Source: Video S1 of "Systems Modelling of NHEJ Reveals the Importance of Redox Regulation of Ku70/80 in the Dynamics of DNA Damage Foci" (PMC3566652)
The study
The authors combine live imaging of human MRC5 fibroblasts with a stochastic computer model of non-homologous end joining, a pathway that repairs DNA double-strand breaks, to study how DNA damage foci behave over time in untreated and gamma-irradiated cells.

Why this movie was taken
It is the example of unstressed (not irradiated) cells; a companion movie shows stressed cells. The cells express the fusion protein AcGFP-53BP1c, shown here in greyscale. 53BP1 is recruited to the focus of proteins built around a double-strand break, so a bright spot of the reporter marks a damage focus. Single panel. Z stacks were taken with a 40x oil objective on a confocal microscope at 37°C, every 10 or 12 min for 30 h in the study; this file has 59 frames, with a printed clock running from 0 to 580 min, which fits 10 min per frame. The scale bar has no printed length; it is 10 µm in the matching still figure and probably the same here. How the stacks were projected is not stated.

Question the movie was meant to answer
In cells that have not been irradiated, are there 53BP1 foci, and what happens to each one over time?

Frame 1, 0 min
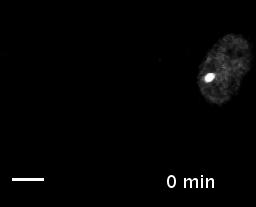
An unirradiated human fibroblast is already carrying one 53BP1 focus: its nucleus, dim with unbound AcGFP-53BP1c, holds a single intense accumulation near one edge. The rest of the cell is unlabelled, because the reporter stays in the nucleus. The darker patches in the nucleoplasm are probably nucleoli, from which the reporter is largely excluded.

From other work, a double-strand break activates ATM, which phosphorylates H2AX in the flanking chromatin. MDC1, RNF8 and RNF168 then build ubiquitin marks, and 53BP1 binds these together with methylated histone H4. Many copies gather around one lesion, so a break too small to see becomes a visible spot. Meanwhile Ku, DNA-PKcs and ligase IV with XRCC4 can rejoin the ends, and the focus disperses as the marks are removed. The spot therefore reports the chromatin response, and only indirectly the break itself.

Without irradiation, breaks can come from reactive oxygen species or faulty replication. If the bar is 10 µm, this focus spans roughly 3 µm, so it is probably a mature assembly, perhaps a persistent lesion or a 53BP1 body around under-replicated DNA inherited through mitosis. One frame cannot give its age. Following it will show whether it resolves, and whether new foci arise.

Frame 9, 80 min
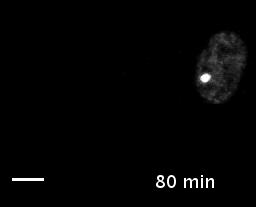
The fibroblast is maintaining its one 53BP1 focus: after 80 min the focus is still compact and intense, and no second one has appeared. In other cells, 53BP1 molecules at a focus exchange with the nucleoplasmic pool within seconds to minutes. Persistence here therefore probably means that the modified chromatin keeps offering binding sites, replacing molecules that leave, and not that the same molecules stay put.

Many simple breaks are rejoined by end joining within tens of minutes, so this survival favours a slowly repaired lesion or a 53BP1 body, without separating them. The focus's outline varies slightly, but shows no lasting growth or shrinkage; its saturated signal could hide modest gain or loss of protein.

The focus keeps its place near the same nuclear edge while the whole nucleus shifts and turns a little, as expected if it is anchored to chromatin with limited freedom to move.

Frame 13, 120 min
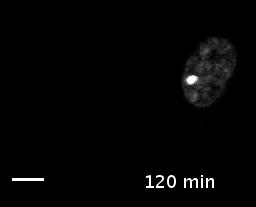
The fibroblast still has not dismantled its damage focus at 120 min, so the chromatin around this lesion has kept recruiting 53BP1 for two hours. The focus is slightly elongated at 90 and 100 min and rounder again by 110 to 120 min, without splitting or steadily shrinking. Local chromatin movement or a change in the focus's tilt could explain that, so it is not evidence of repair.

53BP1 is also gathering at a second site, between the main focus and the nearby nuclear pole. A faint, compact accumulation appears at 90 min and reaches about three and a half times the nucleoplasmic level at 100 min, well above the pool's own unevenness. It sinks into that unevenness at 110 min and is back in nearly the same place at 120 min. This fits a small focus starting to assemble, with few binding marks, though movement in depth through the sampled planes could explain the dip. It is far weaker than the main focus, so lasting growth at this position is still needed to show a full damage response.

Another faint patch toward the opposite pole at 120 min barely exceeds the pool's unevenness, so it cannot be counted as a focus.

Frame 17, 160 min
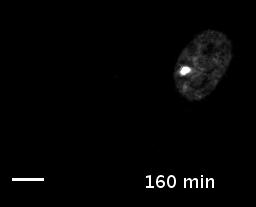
The fibroblast keeps its main 53BP1 focus through 160 min, and the faint second accumulation between that focus and the nearby pole also persists, without maturing into a strong focus. 53BP1 at this site is again about three times the nucleoplasmic level at 130 min, then slips to somewhat under that by 160 min while remaining the most concentrated 53BP1 outside the main focus. It lies about 5 µm from the main focus, if the bar is 10 µm, and holds that place to within about half a micrometre as the nucleus shifts.

The fixed position over several frames makes chance unevenness of the pool unlikely, and suggests that one stretch of chromatin there binds 53BP1 modestly. In irradiated cells, foci usually become conspicuous within about 30 min of a break, so the lack of growth argues against a new, strong damage response. A small lesion with few binding marks, or a focus lying partly outside the sampled planes, fits better.

The patch toward the opposite pole loses its contrast by 150 to 160 min, so it was probably just nucleoplasmic unevenness. The main focus changes outline from frame to frame but shows no trend toward dispersal.

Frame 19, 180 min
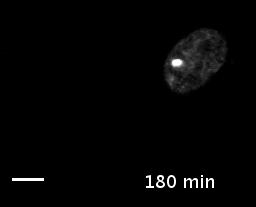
The fibroblast still keeps its main 53BP1 focus at three hours, with no clear loss of size or intensity, so whatever maintains 53BP1 binding at this lesion has not been removed.

Meanwhile the nucleus moves and turns by about 14 degrees, most of it in the ten minutes between 160 and 170 min. The main focus and the weak accumulation near the adjacent pole turn with it and stay about 5 µm apart, if the bar is 10 µm. Both therefore appear tied to the same chromatin framework and not drifting freely in the nucleoplasm. The focus's slightly long axis swings in the same direction, so some of its earlier outline changes may also have been rotation. In other fibroblasts, the cytoskeleton turns the nucleus through its links to the nuclear envelope; the turning need not reflect the damage response.

The weak site is small and faint at 170 min and broader again at 180 min. It has neither matured nor disappeared, so its dimming by 160 min was not the start of a lasting loss.

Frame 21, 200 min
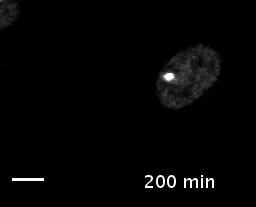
The fibroblast still maintains its main 53BP1 focus at 200 min, with no clear loss of size or intensity, so the chromatin signal that holds 53BP1 there remains in place. The focus narrows slightly toward the nearby nuclear edge at 200 min, but earlier outline changes were as large, so this is not evidence of disassembly.

The weak accumulation near the adjacent pole shrinks by 190 min and is barely distinguishable from the nucleoplasmic pool at 200 min. 53BP1 binding there may be falling, or the site may have moved in depth; since it has faded and returned before, its loss is not yet established.

A second fibroblast's nucleus begins to enter view at 190 min and shows more by 200 min. Its pool of AcGFP-53BP1c resembles the first cell's, but too little is visible to judge its foci. Both nuclei move the same way between 190 and 200 min, so stage shift may contribute to apparent migration.

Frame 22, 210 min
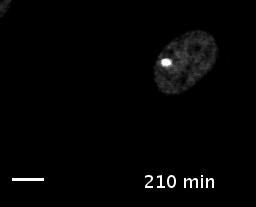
The fibroblast keeps its single strong 53BP1 focus at 210 min, so the chromatin marks holding 53BP1 at this lesion are still in place. The slight narrowing toward the nuclear edge seen at 200 min has gone, and the focus is again a compact oval of similar size. That supports reading the narrowing as a passing change in shape or tilt, not the start of disassembly.

At the weak site near the adjacent pole, 53BP1 no longer stands out from the nucleoplasmic pool. Two successive frames with little or no enrichment make a real decline more likely, though the site may still lie at a poorly sampled depth.

The nucleus moves about 4 to 5 µm, if the bar is 10 µm, with almost no turning, and the focus keeps its place within it. The second nucleus shifts in a similar direction and has nearly left view, so much of this movement is probably stage shift and not migration.

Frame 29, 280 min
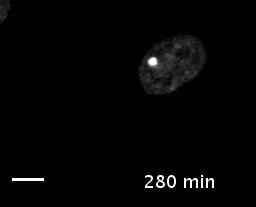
The fibroblast sustains its single strong 53BP1 focus to 280 min, but holds a little less protein there than in the first three hours. From 250 to 280 min the focus signal above the nuclear pool is about 13% below its early average, and the focus is slightly smaller; saturation makes this a minimum. The nucleus has meanwhile spread by about 13% in area, if its projected outline is a fair guide, and its pool has thinned by several percent, so dilution of free 53BP1 or fading of the reporter may explain part of the drop. This lengthening persistence fits a slowly repaired lesion or a 53BP1 body better than a simple break that is quickly rejoined, though marks can outlast rejoining of the ends.

53BP1 does not visibly gather again at the earlier weak site, so that accumulation has probably dispersed or left the sampled depth without becoming a lasting focus.

At 270 and 280 min, slight reporter enrichment lies along the opposite long edge, about 10 µm from the main focus, if the bar is 10 µm, so it is not the earlier weak site. The nucleus turns slightly and its edge flattens there, so overlapping or folded nuclear material is as plausible as new 53BP1 recruitment. A compact, brightening spot would favour recruitment.

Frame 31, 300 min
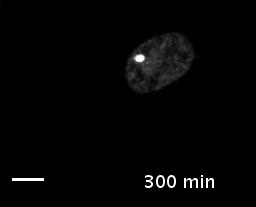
The fibroblast keeps 53BP1 concentrated at its one strong focus to 300 min, so the chromatin there still retains the protein after five hours. The focus goes from round to oval, with its long axis pointing in a different direction at 290 and 300 min while the nucleus barely turns. Local chromatin movement or a change in the focus's tilt is therefore more likely than whole-nucleus rotation, and the focus loses no further protein in this interval.

Along the opposite long edge, the slight enrichment condenses to a small, faint spot at 290 min but is gone by 300 min. It has kept the same place relative to the main focus, to within about 1 µm if the bar is 10 µm, in three successive frames from 270 min. That steadiness favours brief, weak 53BP1 binding on one stretch of chromatin over random unevenness. It never brightened, reaching only about twice the pool and no more than the brightest irregularities elsewhere, so it is a possible short-lived focus and not an established one. A fold in the nuclear edge or a shift in depth could still explain it.

Both nuclei move the same way, and the second leaves view, so shared stage drift probably explains much of this displacement.

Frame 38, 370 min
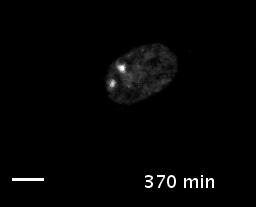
The fibroblast is building a second 53BP1 focus without irradiation. 53BP1 gathers weakly near the adjacent nuclear pole at 320 min, where the authors' arrow points, forms a distinct spot by 340 min, dims at 350 min and is bright and compact at 360 and 370 min. This recruitment over tens of minutes fits a spontaneous damage response in which modified chromatin accumulates binding sites.

The focus lies 5 to 6 µm from the main one, if the bar is 10 µm, and its position relative to the main focus matches that of the weak site of 90 to 180 min to within about half a micrometre. My reading that this site had dispersed without becoming a lasting focus therefore needs revising: the simplest explanation is that the same lesion, never fully repaired, is regaining 53BP1. A new break in the same small region remains possible.

The main focus loses protein over the same period. Its signal above the pool falls steadily from about 310 min and is some 30% lower by 370 min, with the focus elongated at 330 min and visibly smaller by 360 min. This is its first marked decline, and partial removal of its binding marks would explain it. Because the second focus grows as this one weakens, a change in nuclear tilt, or competition for 53BP1, could contribute; the large nuclear pool, which thins only slightly, makes competition the weaker idea.

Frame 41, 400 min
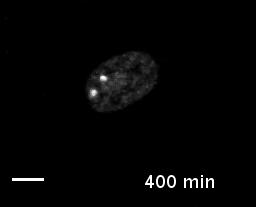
The fibroblast now sustains two 53BP1 foci of comparable brightness, so the second damage response has lasted beyond its assembly. 53BP1 at the newer focus near the pole is larger and brighter at 380 min, weaker and more diffuse at 390 min, then bright and compact again at 400 min. The main focus shows no matching dip at 390 min, so the whole nucleus probably did not move in depth; local movement or a brief change in binding is more likely, and it is not resolution.

The main focus goes on losing 53BP1. It has a bright centre at 390 min, but it keeps getting smaller, to roughly 2 µm across if the bar is 10 µm, and by 400 min its signal above the pool is only about half of what it was at 300 min. The outer chromatin of the focus is therefore probably releasing 53BP1 while the core still binds it densely. That could be the start of dispersal, and compaction alone would not remove so much signal, although saturation of the earlier focus makes the true loss uncertain.

The foci remain 5 to 6 µm apart, consistent with chromatin anchoring. The main focus appears slightly farther from the nuclear edge, so slight nuclear rolling may contribute. The newer focus has gained about a third more signal since 370 min, so competition for 53BP1 is not excluded, though it remains a guess.

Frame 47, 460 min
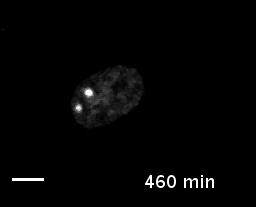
The fibroblast keeps both damage foci, and the main one regains 53BP1. That focus reaches its lowest point at 410 min, small and dimmer, then recovers from 420 min. By 460 min its signal above the pool has nearly doubled and it is roughly 2.5 to 3 µm across if the bar is 10 µm. My reading that it might be dispersing now looks wrong: the chromatin there can still recruit or retain more 53BP1 after more than seven hours, which fits an unresolved lesion or a 53BP1 body. The nuclear pool dims by about a tenth meanwhile, so this is a local gain and not a general brightening.

A faint lobe beside the main focus at 420 min may be 53BP1 on a neighbouring stretch of chromatin, but it is seen only once.

The newer focus has lasted about two hours as a distinct spot. It loses perhaps a tenth of its signal from 440 min but stays compact and bright, so it is not clearly resolving. Because it holds nearly steady while the main focus doubles, neither a shared limit of 53BP1 nor a simple see-saw tilt of the nucleus explains the main focus's recovery well. Each focus seems to follow the binding state of its own chromatin, though a local change in depth remains possible.

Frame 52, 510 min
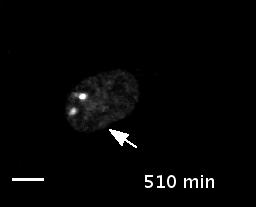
The fibroblast assembles and loses a third, short-lived 53BP1 focus while its two long-lived foci persist. 53BP1 gathers at the long nuclear edge opposite the main focus at 480 min, stays through 500 min as a small, faint spot of slightly rising strength, about three times the pool, and is gone at 510 min; the authors' arrows mark the site at both ends. A lifetime of 20 to 40 min fits a simple break rejoined quickly by end joining, with few marks to remove, and in other irradiated cells most 53BP1 foci are also visible for only 20 to 80 min (PMC7555951). The movie cannot show rejoining, and the abrupt loss straight after its brightest frame keeps movement out of the sampled depth possible.

This site lies about 10 µm from the main focus, if the bar is 10 µm, and within about 1 µm of the faint spot of 270 to 290 min. That makes the earlier spot more likely to have been weak 53BP1 binding at the same chromatin than a nuclear fold.

The main focus is fullest at 470 min and holds about a fifth less by 510 min, so its recovery has stopped for now. The lobe beside it, seen once at 420 min, returns at 500 and 510 min, which makes 53BP1 on neighbouring chromatin more likely. The second focus is slightly dimmer at 510 min, but it has recovered from larger dips before.

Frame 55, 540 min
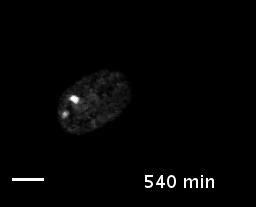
The fibroblast keeps both long-lived 53BP1 foci, but the newer one, near the nuclear pole, may be losing protein. That focus is weaker and stretched at 520 min, partly recovers its bright centre at 530 min, and is smaller and dimmer at 540 min than at 510 min. If the loss continues, it would fit gradual removal of the marks that hold 53BP1 there, some 200 min after the focus became distinct. Its past recoveries, and possible changes in depth, mean resolution is not yet shown.

The main focus stays intense after nine hours. Its side lobe fades to a short taper by 530 min and is no longer separate at 540 min, so 53BP1 there may have dispersed, merged with the focus or been hidden by a change in tilt.

Near the short-lived third site, a faint patch is visible at 530 and 540 min, again about 10 µm from the main focus if the bar is 10 µm. Weak 53BP1 binding may linger or recur there, but it barely exceeds nucleoplasmic unevenness and is not a re-formed focus.

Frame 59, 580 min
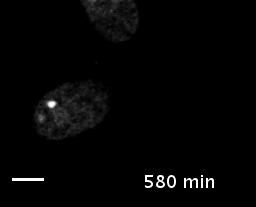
The fibroblast is gradually losing 53BP1 from its newer focus near the nuclear pole, while the main focus persists to the end of the movie. The newer focus has a bright, compact centre at 550 min, then dims through 560 and 570 min to a small, diffuse patch at 580 min. It has lost about 60% of its signal since 510 min and is back to about the strength of the weak accumulation seen at this site between 90 and 180 min. The nuclear pool hardly changes from 550 min and the main focus loses less than a fifth, so bleaching does not explain the fall. Slow fading probably does contribute to the pool's decline of about a quarter over the whole movie. Removal of the marks that hold 53BP1 probably explains the newer focus's decline some four hours after it formed, but a depth change remains possible and resolution is incomplete.

The faint patch at the short-lived third site is gone by 560 min. A neighbouring nucleus shows a bright spot at 560 min only, too briefly to interpret.

Unirradiated cells can therefore carry foci with very different fates: one lasting at least 580 min while its protein content falls and recovers, one forming and fading over hours, and one lasting tens of minutes. The longest-lived may be a poorly repairable lesion or a 53BP1 body; the reporter cannot distinguish them.

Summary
A double-strand break makes nearby chromatin bind 53BP1, probably through ATM, γH2AX and RNF8/RNF168-dependent marks known from other work. AcGFP-53BP1c therefore reports this chromatin response, not the broken ends. The unirradiated fibroblast carried one strong focus from 0 to 580 min. It was steady for about three hours, slightly weaker by 250 min, lost about half of its remaining signal between 310 and 410 min, then regained most of it by 470 min and was still intense at the end. A weak accumulation near the adjacent nuclear pole appeared at 90 min and persisted, with a dip at 110 min, to 180 min. At the same place relative to the main focus, 53BP1 gathered again from 320 min and formed a distinct second focus by 340 min. It stayed bright for about three hours, then faded to a diffuse patch by 580 min. A third, faint focus appeared at the opposite nuclear edge at 480 min and was gone by 510 min. All sites kept their relative positions to within about 1 µm as the nucleus moved and turned, consistent with chromatin anchoring, although stage shift probably explains some of the displacement. The nucleus's outline also grew by about a fifth in area by 330 min, through growth or flattening.

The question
Yes, this unirradiated cell has 53BP1 foci, and their fates differ; other untreated cells also carry about two foci per nucleus on average (PMC7555951). One is present at 0 min and persists at 580 min, so its lifetime is at least 580 min and its true start and end are unknown. The second becomes distinct at 340 min, is compact at 460 min and is fading, but not gone, at 580 min. The third is visible from 480 to 500 min and absent at 510 min. The movie clearly answers whether foci occur in this cell, but only partly what happens to each. Depth changes could mimic gain or loss, saturation hides the true size of changes in the main focus, loss of a focus does not prove rejoining, and one cell cannot give typical frequencies or lifetimes.

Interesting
First, the second focus formed within about half a micrometre of where weak enrichment had appeared at 90 to 180 min, and faded back to about that strength. One lesion may have waxed, waned and regained 53BP1, or that chromatin may break repeatedly. Counting by appearance would then score one lesion as two foci. I have moderate to high confidence that it is the same region, but not that it is the same break. Tagging nearby loci and imaging finer z stacks would test this.

Second, the main focus lost more than half of its signal and recovered without dispersing, with a side lobe at 420 and 500 to 510 min. The loss coincided with growth of the second focus, but the second focus held steady while the main one recovered, so competition for 53BP1 is not a sufficient explanation. Its chromatin domain may remodel around a lasting lesion or 53BP1 body. Persistence is clear, but remodelling is uncertain because local tilt or depth could contribute. FRAP, three-dimensional volume measurements, and γH2AX, cell-cycle and telomere labelling could separate these possibilities.

Third, faint signals recurred about 10 µm from the main focus, if the bar is 10 µm, at 270 to 290 and 480 to 500 min, within about 1 µm of each other, and marginally at 530 to 540 min. This could be a fragile site, but confidence is low because the first and last were barely above the pool's unevenness. Locus tagging with faster imaging, with and without mild replication stress, would test it.

